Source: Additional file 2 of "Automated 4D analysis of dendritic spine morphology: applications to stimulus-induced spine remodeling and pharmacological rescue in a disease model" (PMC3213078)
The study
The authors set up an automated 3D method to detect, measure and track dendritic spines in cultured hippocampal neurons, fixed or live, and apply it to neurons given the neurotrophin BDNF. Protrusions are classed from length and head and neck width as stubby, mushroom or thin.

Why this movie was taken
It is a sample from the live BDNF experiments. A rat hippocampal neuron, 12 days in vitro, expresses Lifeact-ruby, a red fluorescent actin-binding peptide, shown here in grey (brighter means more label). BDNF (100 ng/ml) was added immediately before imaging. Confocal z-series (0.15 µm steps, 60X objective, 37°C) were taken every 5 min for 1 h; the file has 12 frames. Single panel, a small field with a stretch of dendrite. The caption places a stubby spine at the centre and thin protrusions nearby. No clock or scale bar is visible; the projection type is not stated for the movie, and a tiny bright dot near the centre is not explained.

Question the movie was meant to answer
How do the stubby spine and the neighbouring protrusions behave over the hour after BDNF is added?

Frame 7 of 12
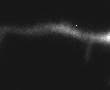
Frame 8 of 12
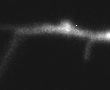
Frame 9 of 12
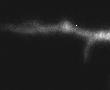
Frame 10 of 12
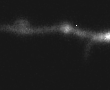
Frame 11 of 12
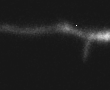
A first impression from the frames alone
A swelling appears on the opposite side of the shaft where the long process had been attached, just as that process disappears. Seen: the long process is attached in frame 8 and gone in frame 9. In frame 9 the shaft near that site is broad and lens-shaped, with a faint arc on the spine's side. In frame 10 there is a compact rounded bulge, perhaps paler in the middle. Judged by eye and measured from the spine, the bulge lies close to where the process was attached in frames 5 and 8. By frame 11 it is gone. My notes treated the loss and the swelling as separate events. Inference: they may be one event, with the process folding across or collapsing onto the shaft, coiling, and then being absorbed or sliding out of the field. This would be a different fate from simple retraction. Alternatives are a travelling actin-rich ruffle, a mobile varicosity, or coincidence while the process lies outside the field.

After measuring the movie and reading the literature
Brief dendrite bulge after a process left view
A short-lived bulge of actin label appears once on one side of a dendrite for two 5-minute frames, but the movie cannot show whether it was made from the long thin process that vanished just before, because that process may simply have moved past the edge of the small picture.

The decisive tests cannot be run: the z-stack, a wider field and faster frames are not available. What follows concerns one event on one dendrite, in 2 of 12 frames.

The bulge is genuine. In frames 9 and 10 the upper side of the far dendrite stands about 9-12 pixels above the shaft ridge, against mostly 4-7 elsewhere, and is flat again in frame 11. The stubby spine and short neighbouring process keep their places, so stage drift does not explain it. It is not a ring. A notch that first suggested two strands did not hold up: other frames have equally deep notches.

The loss of the process is not established. It is absent in all of frames 9-12. But its base had wandered toward the left edge, and in frame 7 it was almost outside the picture, only to return in frame 8. A second such shift would hide it without any retraction.

The shared position is partial. The swelling first peaks 16-19 pixels nearer the spine than the frame-8 base, although its far end comes close to that base. Only in frame 10 is it within about 7 pixels. A smaller bump on the same side existed in frames 3-5, with the process attached.

Signal accounting speaks both ways. For folding: shaft signal in frame 10, relative to the right side, is 0.23 above the usual 0.50, just what the visible process held in frame 8. Against folding: total left-side signal fell from 1.02 to 0.62 and 0.76 instead of being kept, and frame 8 already had a bright shaft (0.79) with the process still attached. Frame brightness is too unstable for a verdict.

I favour, at about 50%, a brief actin-rich swelling of the shaft, with the process out of the field. That is inferred, and the timing coincidence counts against it. Folding and absorption stays at about 15%; a crossing neurite, a mobile varicosity and a focus effect share the rest.

Neither of the two other movies shows a matching bulge, but both are poor tests. All five figures were viewed; none shows this event, and the paper says that retraction with re-emergence at the same site was not evaluated. The nearest known work is moving actin blobs in fly dendrites (PMC6168249), followed by actin waves that widen young hippocampal neurites (PMC4805541). What remains new is a single unexplained instance.

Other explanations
1. Process folds onto the shaft, coils and is absorbed, about 15%. For: exact timing; near end of the frame-9 lens close to the frame-8 base; the frame-10 gain matches the visible process. Against: no filament or ring seen; frame-9 peak offset; total signal not conserved in frame 9; out-of-field precedent in frame 7. The notch is not specific.
2. Another neurite, growth-cone-like tip or process crossing or crawling on the shaft, about 15%. For: peak displacement. Against: no connection seen; not resolvable.
3. Mobile varicosity or organelle-filled swelling, about 10%. For: displacement, brighter left edge in frame 12. Against: one-sided, no clear swelling in frame 11; no volume or membrane marker.
4. Focus, z-range or projection effect, about 10%. For: large brightness changes between frames, projection unknown. Against: local and one-sided while spine and short process stay in place.

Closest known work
Nearest: PMC6168249 (passages opened). Lifeact-labelled actin blobs move along Drosophila dendrites in both directions at about 1-1.4 µm/min, some coming from neighbouring retracting dendrites. Same: mobile actin accumulation in a dendrite, even with a retraction link. Differs: fly sensory neurons, fast sampling, and no opposite-side bulge in the passages read.
PMC4805541 (passages opened): actin waves in young rat hippocampal neurites move at 2-3 µm/min, transiently widen the shaft and still occur in nascent dendrites. Differs: 1-2 DIV neurons for most data.
PMC3788765 (passages opened): dendritic filopodia of rat hippocampal neurons protrude, retract and touch each other; no matching bulge in the passages read.
PMC8960877 (not opened; search abstract only): filopodia twist, buckle and coil.
Left as new: only this single instance in a 12 DIV hippocampal dendrite after BDNF, with no shown mechanism.

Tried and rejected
Stage drift: rejected. Ring: not found. Two strands: my earlier bins gave notches above the 95th percentile of ordinary shaft in 3 of 4 frame-9 bins and 2 of 3 frame-10 bins; with other bins this fell to 2 of 7 in each frame, and frames 2, 5 and 8 have equal notches in single bins, so it is dropped as evidence. The positive control in frame 5 failed; simulated strands 6 px apart give a median notch of 10%. Signal accounting: run twice, not decisive. One swelling travelling from frame 9 to 12: fits 9 and 10, but frame 11 has no clear swelling. No physical size or speed is claimed, as the live pixel size is not given.

